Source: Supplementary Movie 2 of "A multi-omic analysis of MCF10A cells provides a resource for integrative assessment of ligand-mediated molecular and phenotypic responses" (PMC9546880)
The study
The authors treat MCF10A cells, a non-transformed human mammary epithelial line, with a panel of extracellular ligands (EGF, HGF, OSM, and BMP2, IFNG or TGFB each with EGF) and measure molecular and cellular responses over 48 h.

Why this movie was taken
It is one of seven live-imaging movies, one per ligand condition plus a PBS control. Cells were plated on collagen-1, kept 18 h in medium with serum but without EGF or insulin, then given OSM (oncostatin M, an IL6-family cytokine; 10 ng/ml in the methods) at 0 h. Single panel, phase contrast, no fluorescent marker; greyscale shows cell outlines and texture only. IncuCyte FLR, 10X objective, one image every 30 min for 48 h; the clock in hours is at lower right. No scale bar is given.

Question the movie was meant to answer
How do the number, shape, arrangement and movement of the cells change, if at all, over 48 h with OSM?

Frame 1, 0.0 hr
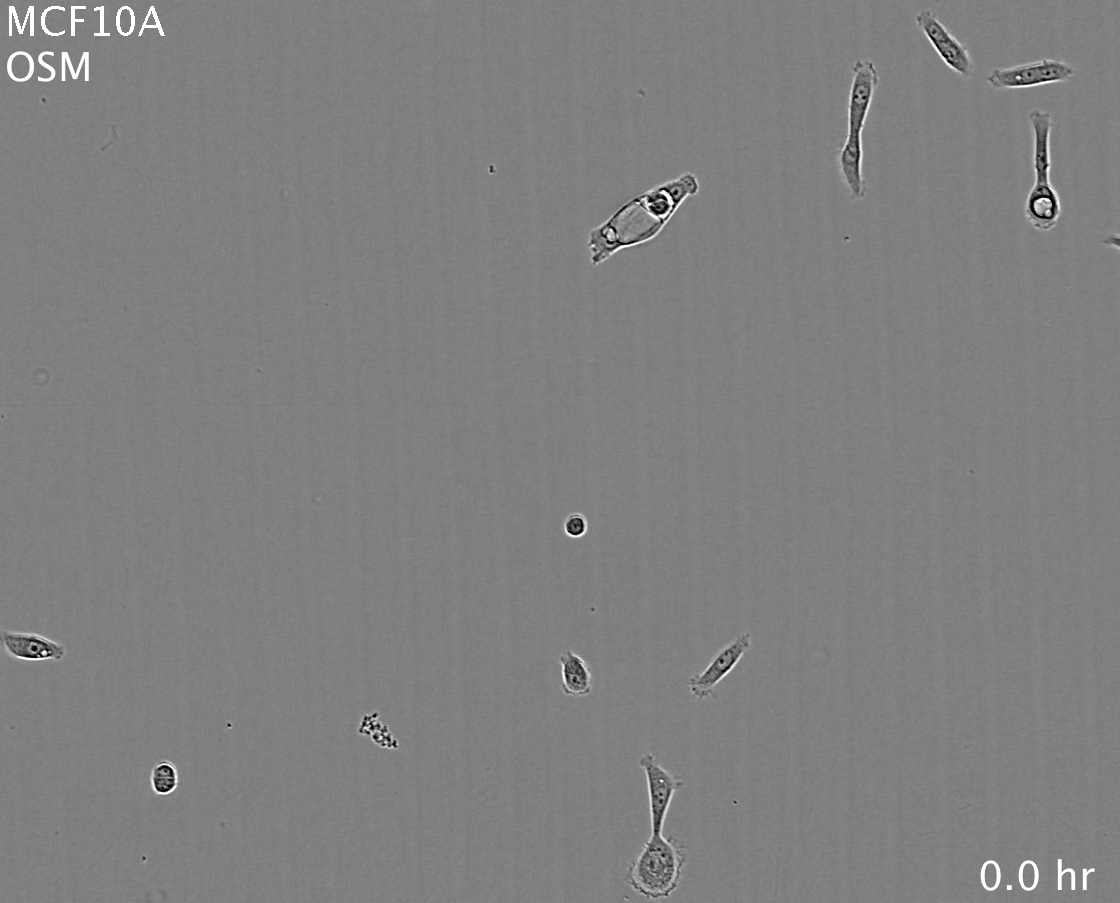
MCF10A cells are mammary epithelial cells that hold on to collagen through integrins, join neighbours through cadherin contacts, and normally rely on EGF and insulin to grow and migrate. After 18 h without either, these cells probably have low ERK and AKT signalling, with many paused in G1. OSM now enters by a different route: in other work it binds gp130 paired with OSMR or LIFR, and the associated JAKs activate mainly STAT3, with some MAPK and PI3K signalling. The experiment therefore asks whether a cytokine can change growth, adhesion and motility without added EGF.

At time zero the population is very sparse, about a dozen cells or small units with open collagen between them, so most cells have no epithelial neighbours. Most are attached but narrow and spindle-shaped, with small ruffled ends and little broad lamella, as expected of starved cells. Several are joined end to end, perhaps recent sisters or cells that have met. Two units hold large clear vacuoles, which could be swollen macropinosomes or cell-in-cell structures. Of two compact round bodies, one is crossed by a line at its middle, so it may be dividing or just divided; the other may be poorly attached or dying. A cluster of small beads resembles apoptotic remains. This state reflects the starvation, not OSM; one frame cannot show movement.

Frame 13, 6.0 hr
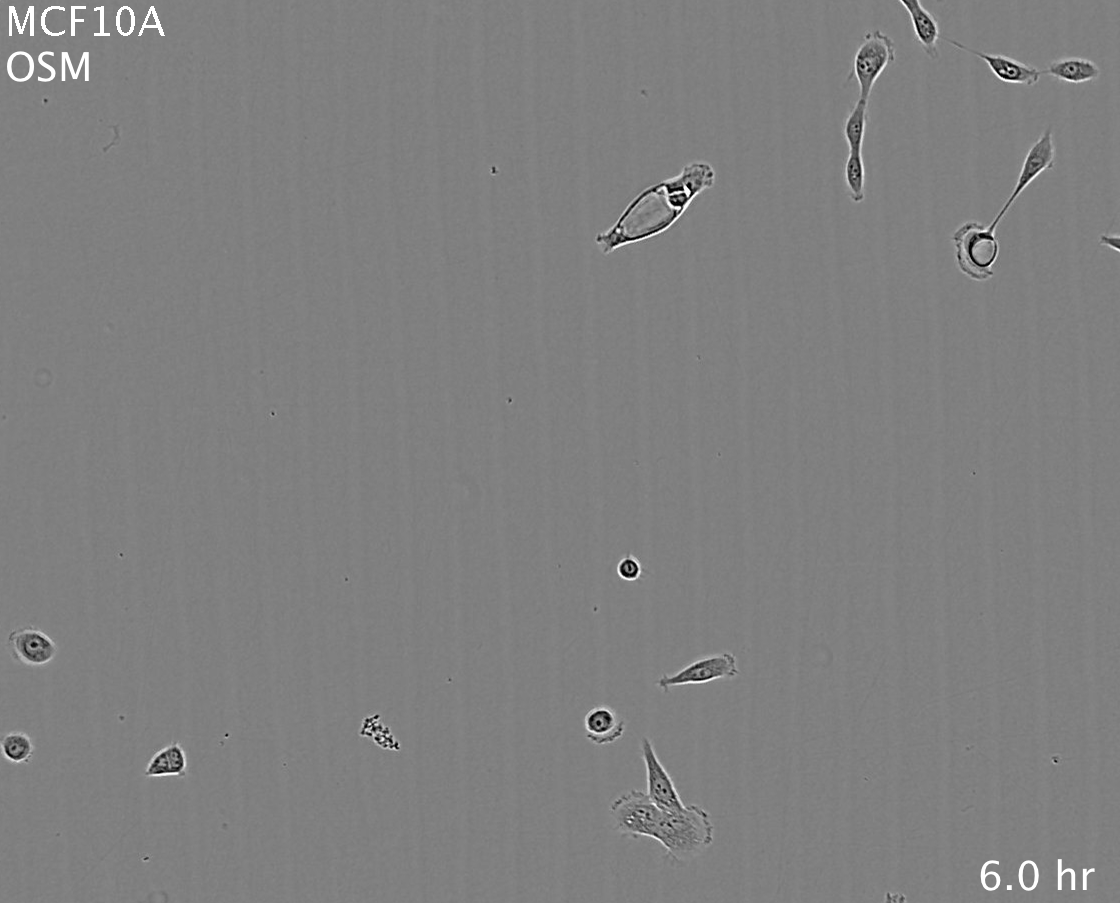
The population is still cycling and adhesive, and two cells divide within 6 h. In the lower pair, one cell drops its contact, is round by 1.5 h, appears as two round daughters at 4 h, then spreads into flat, ruffled cells that the former partner touches again. In the upper pair, one cell is rounded at 5 h and replaced by two sisters by 6 h, making a chain of three. A cell needs many hours to go from G1 to mitosis, so both were probably past G1 before OSM arrived, and these divisions say little about its mitogenic effect.

Other cells shuffle locally, making and breaking end-to-end contacts. One spindle cell rounds at 1 h and respreads without dividing, as if its adhesion is weak. One vacuolated cell spreads a lamella and pulls away from its neighbour on a thin tether. Neither compact round body is dead. One is a single cell that extends short processes and shifts position. The other shows two nuclei and a shared boundary by 3.5 h and then flattens as one unit, so it is probably two sisters, or one binucleate cell, from a division around time zero. Without the control, none of this can be assigned to OSM.

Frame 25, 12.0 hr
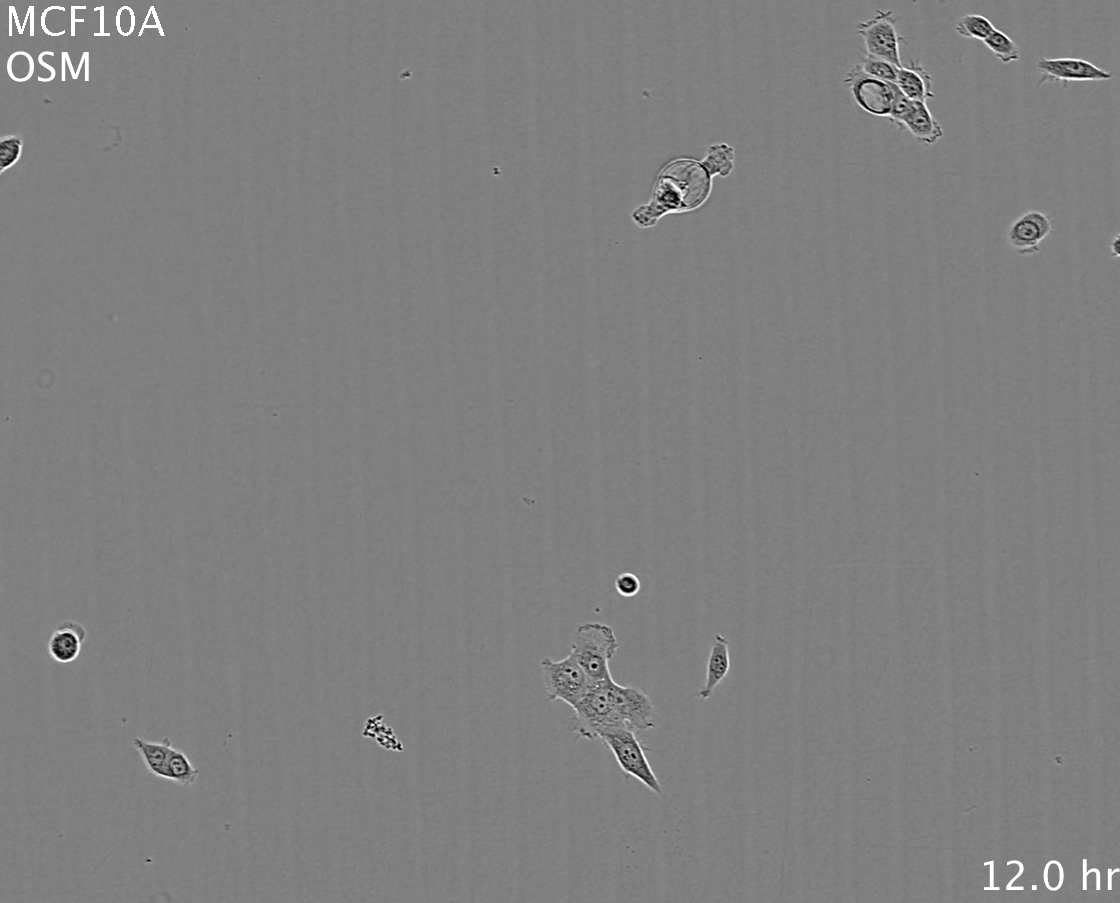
The cells are moving from loose chains toward small epithelial groups, mainly by migration and contact, while three of them also divide. In the lower group, the compact cell beside it respreads and joins by 7 h. The nearby spindle cell rounds at 6.5 h and has become two cells by 8 h; these sisters then dock, one against the group and the other trailing behind it. The group changes shape hourly, shedding and regaining members; at 12 h it is a flat, ruffled patch with one trailing cell, and a spindle cell stands apart. These reversible contacts suggest young cadherin junctions competing with Rac-driven protrusion and contractile pull.

The smaller vacuolated cell crawls to the upper chain behind a lamella, loses its stretched partner by 9.5 h, and is packed into a knot by 12 h. The top cell of that chain rounds at 7 h and divides, and a cell nearby gives a round pair at 11 h. All three dividing cells had probably passed or neared G1 exit when OSM arrived.

The larger vacuolated unit collapses to a sphere by 8 h, then re-extends ruffled lobes, so it remains alive. OSM signalling could favour this clustering, but only the control can show that.

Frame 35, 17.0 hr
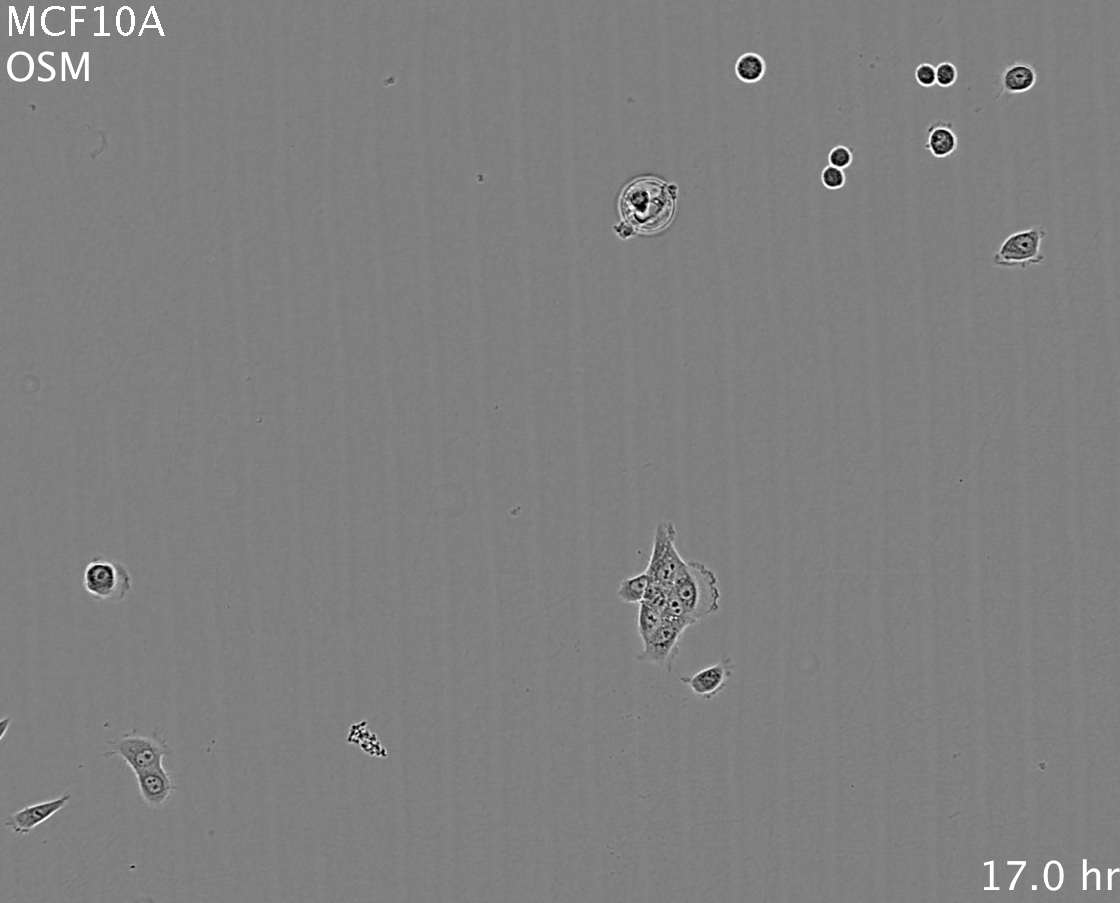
The cells now enter mitosis in a burst, while the two groups behave differently. Around 15.5 h a cell near the lone pair divides; its daughters separate and at least one becomes a spindle within about 1.5 h. Between 16 and 17 h, two compact cells from the upper area each give a round pair, and another rounded cell may be entering mitosis. At 15-17 h, these divisions are late enough that OSM might have helped cells leave G1, probably through STAT3 or modest ERK signalling. Cells already in late G1 remain an alternative.

The upper group sheds single cells from about 13 h, and the rest moves out of view, so cell counts here partly reflect migration. My earlier idea of a general drift into groups was too broad.

The lower group stays cohesive and crawls about two cell lengths toward the isolated round cell, reaching it by 15.5 h; that cell probably respreads at the group's edge. The group also packs more tightly, and one member rounds at 15.5 h, a possible division. The large vacuolated unit collapses again by 14.5 h, so its adhesion remains unstable.

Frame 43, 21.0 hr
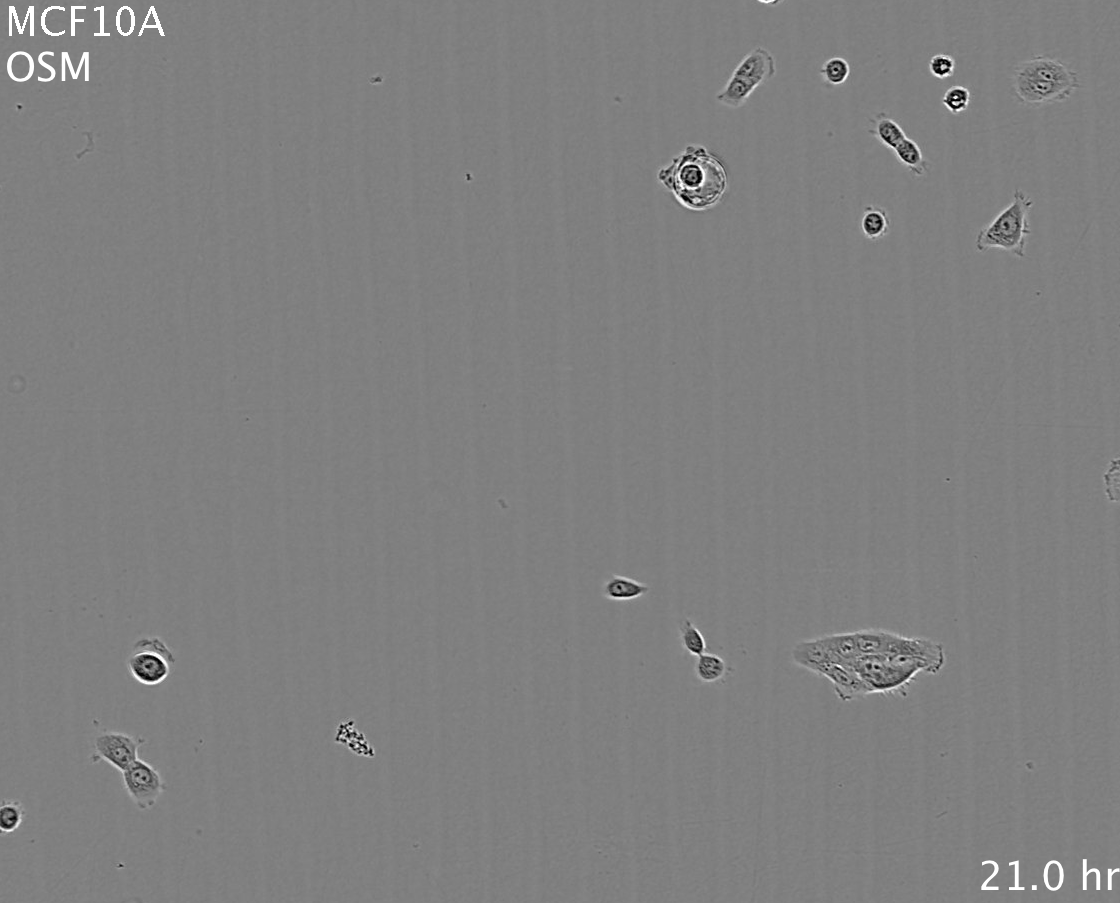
The burst of mitoses continues, and in the upper area it is strikingly synchronous: after the two pairs already seen, three more neighbours divide by 18.5 h, confirming that the rounded cells at 17 h were mitotic. Such clustering fits G1 release by OSM after starvation, but shared ancestry or serum exposure could also synchronise them.

The daughters differ in adhesion. Some sister pairs stay together, two flattening as joined units and one repeatedly stretching on a thin bridge and recoiling, so contact and traction compete. Other sisters separate and remain small and round, suggesting weak integrin spreading.

The lower group crawls about four cell lengths behind a broad lamella, fastest before 20 h, then elongates. It behaves as a coupled sheet, probably with Rac-driven leaders and cadherin-linked followers. Cohesion is incomplete: it leaves one cell behind by 17.5 h and another by 19.5 h, and the second probably divides by 20.5 h. A likely division at the group's edge at 18.5 h is quickly reabsorbed.

The vacuolated unit extends two arms, then retracts them by 20.5 h.

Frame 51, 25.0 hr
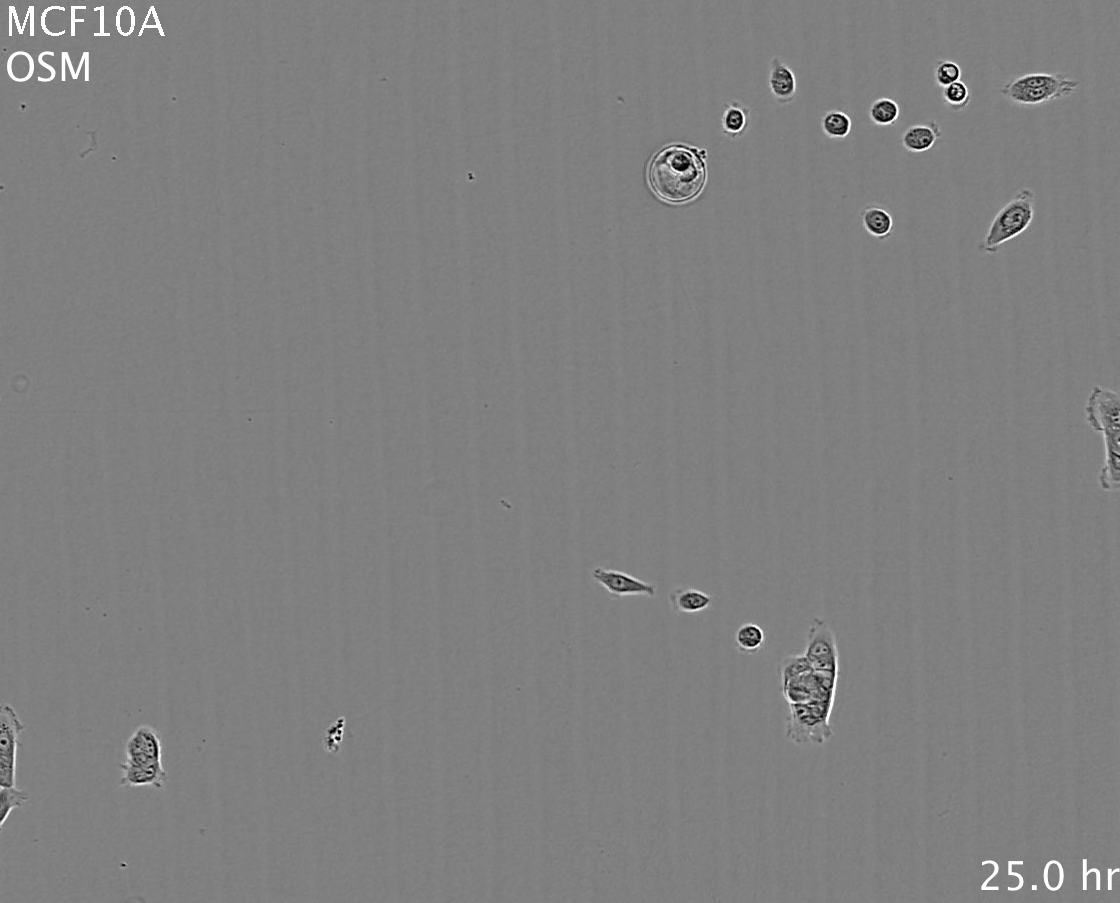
The mitotic burst subsides but does not stop: two cells at left divide. The lower member of the left pair rounds at 21.5 h and is two small bodies at 22 h, which respread against their neighbour to make a cohesive trio by 23.5 h. The lone cell beside it spreads at 21.5 h, is round by 22 h, shows a bar-like metaphase plate at 22.5 h and becomes two daughters by 23 h. By 24.5 h a round cell, probably one of these daughters, has docked on the trio, which compacts into a tight knot by 25 h; the other daughter's fate is unclear.

The lower group stays cohesive but loses directional persistence. It swings its long axis, pulls in to a compact disc at 23.5 h, then elongates again with its middle cells packed tightly. Competing leader lamellae, balanced by shared actomyosin tension, probably explain this turning.

Upper-area sisters lose contact: the bridged pair alternately parts and touches, and one flattened pair separates by 24.5 h, so its cohesion was temporary. The other flat unit contracts and becomes spindle-shaped without separating, so it may be one binucleate cell.

The vacuolated unit has become a persistent sphere, suggesting weaker adhesion. Cells entering at both edges add to the count by migration.

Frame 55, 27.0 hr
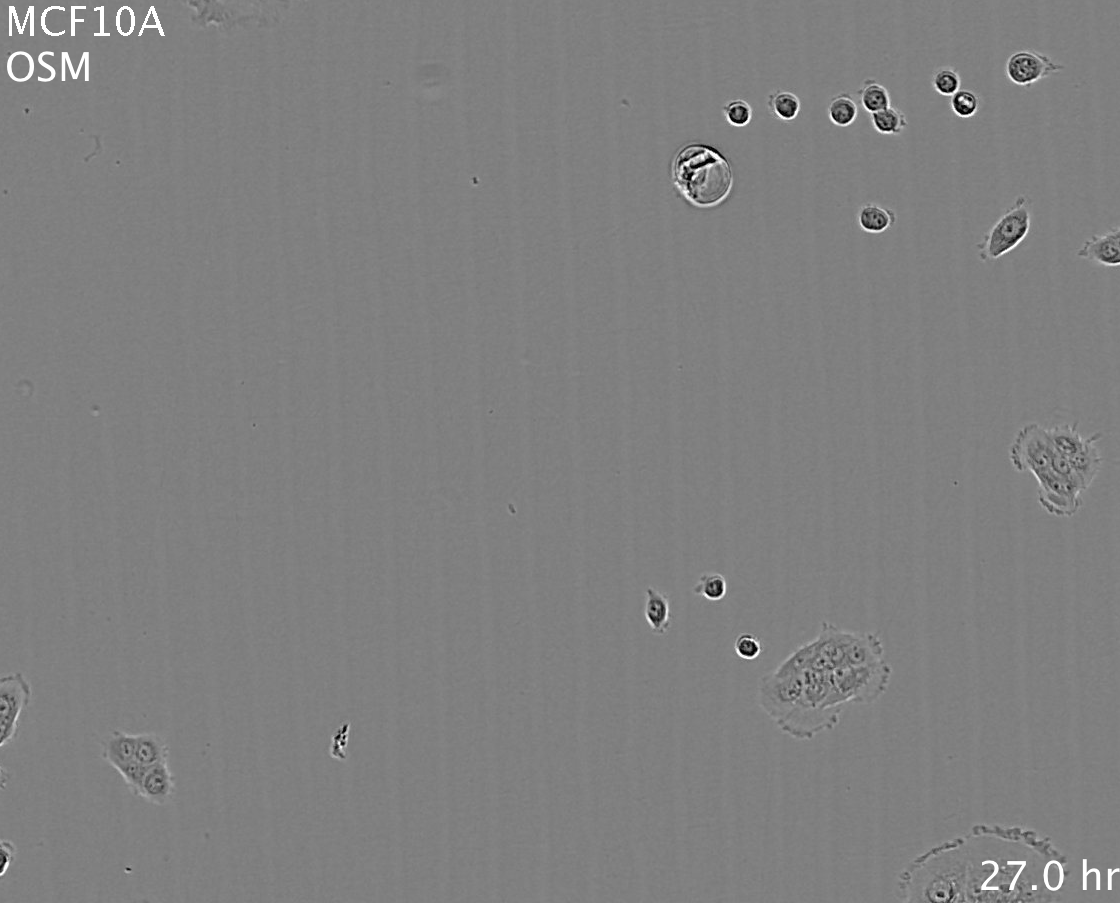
The cells now split into two behaviours: those in groups spread flat and ruffle, while most singles stay small and round. The lower group is narrow at 25.5 h, then broadens from 26 h into a flat, lamella-fringed sheet by 27 h. The knot at left also opens into a flat cluster. Because the lower group's enlargement takes only about an hour, it must be mainly spreading, not growth, probably through Rac-driven protrusion and relaxed contractility. Neighbour contacts may support this spreading, but better-spread cells may simply form groups more readily.

A cohesive group crawls in from the right and a very broad sheet enters from below, so migration again raises the count. I see no clear mitosis. Two upper singles meet by 26 h and stay joined, whereas two near the lower group touch and part by 27 h. The spindle cell at upper right rounds at 25.5 h and respreads undivided. The vacuolated sphere's clear space now fills most of it, suggesting swelling or failing volume control.

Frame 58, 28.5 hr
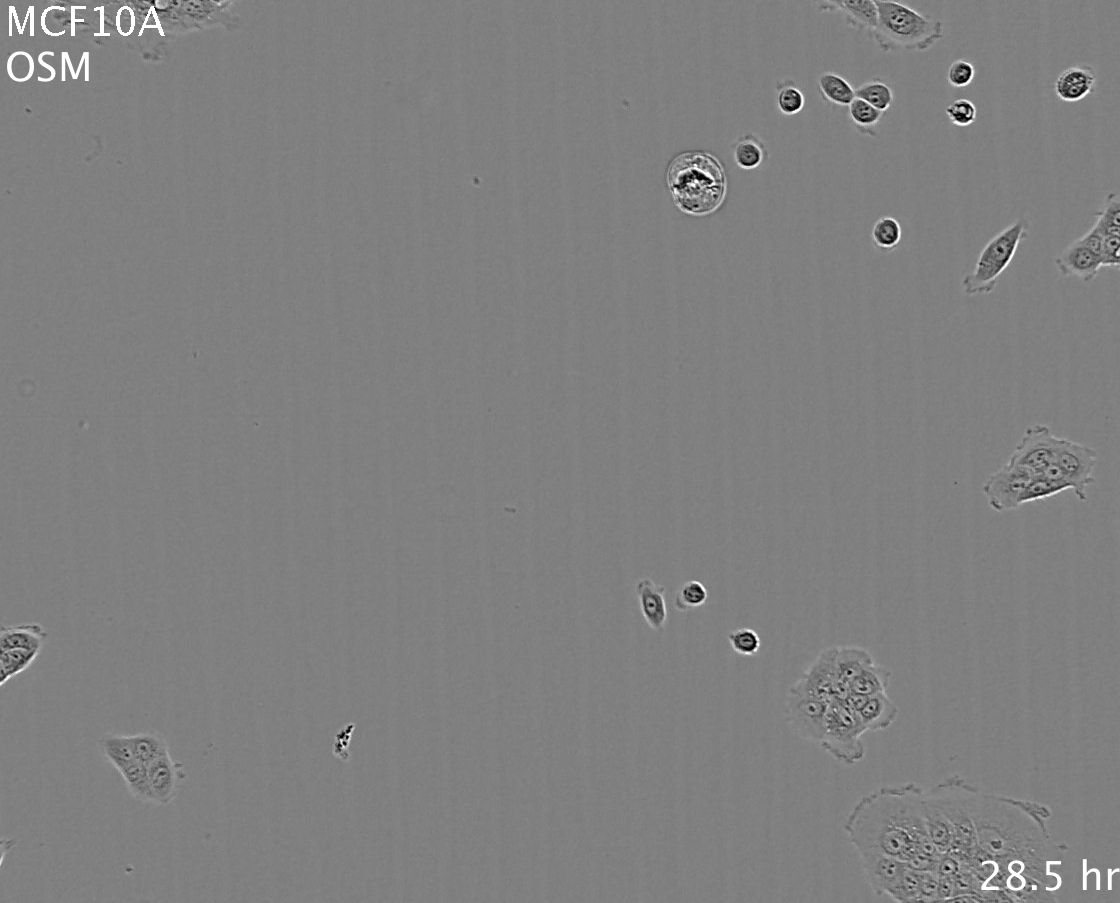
The population is now dominated by collective migration, most clearly in the broad sheet from below, which pushes into open collagen behind very flat, ruffled leading cells while smaller cells stay tightly packed behind. This front-to-rear difference fits Rac-driven leaders coupled by cadherins to followers. The lower group pulls in its wide lamella and shifts toward the sheet, narrowing the gap. The group at right redistributes its protrusions and gains a smooth, concave free edge by 28.5 h, probably an actomyosin cable under tension.

Among the upper singles, one spreads as it meets the joined pair at 27.5 h, and all three form a flatter trio, supporting the link between contact and spreading. Another touches the vacuolated sphere at 28 h, then separates. One of the two round sisters with bright vacuoles is beaded again from 28 h; it has blebbed on and off for hours, and was beaded at 26.5 h and smoother at 27 h, so this is probably reversible blebbing and not a new apoptosis.

The sphere's clear space breaks into granular contents without enlargement, which weakens my swelling idea and suggests vacuole collapse or death. No division is clear, and cells entering at the edges account for most of the rise in number.

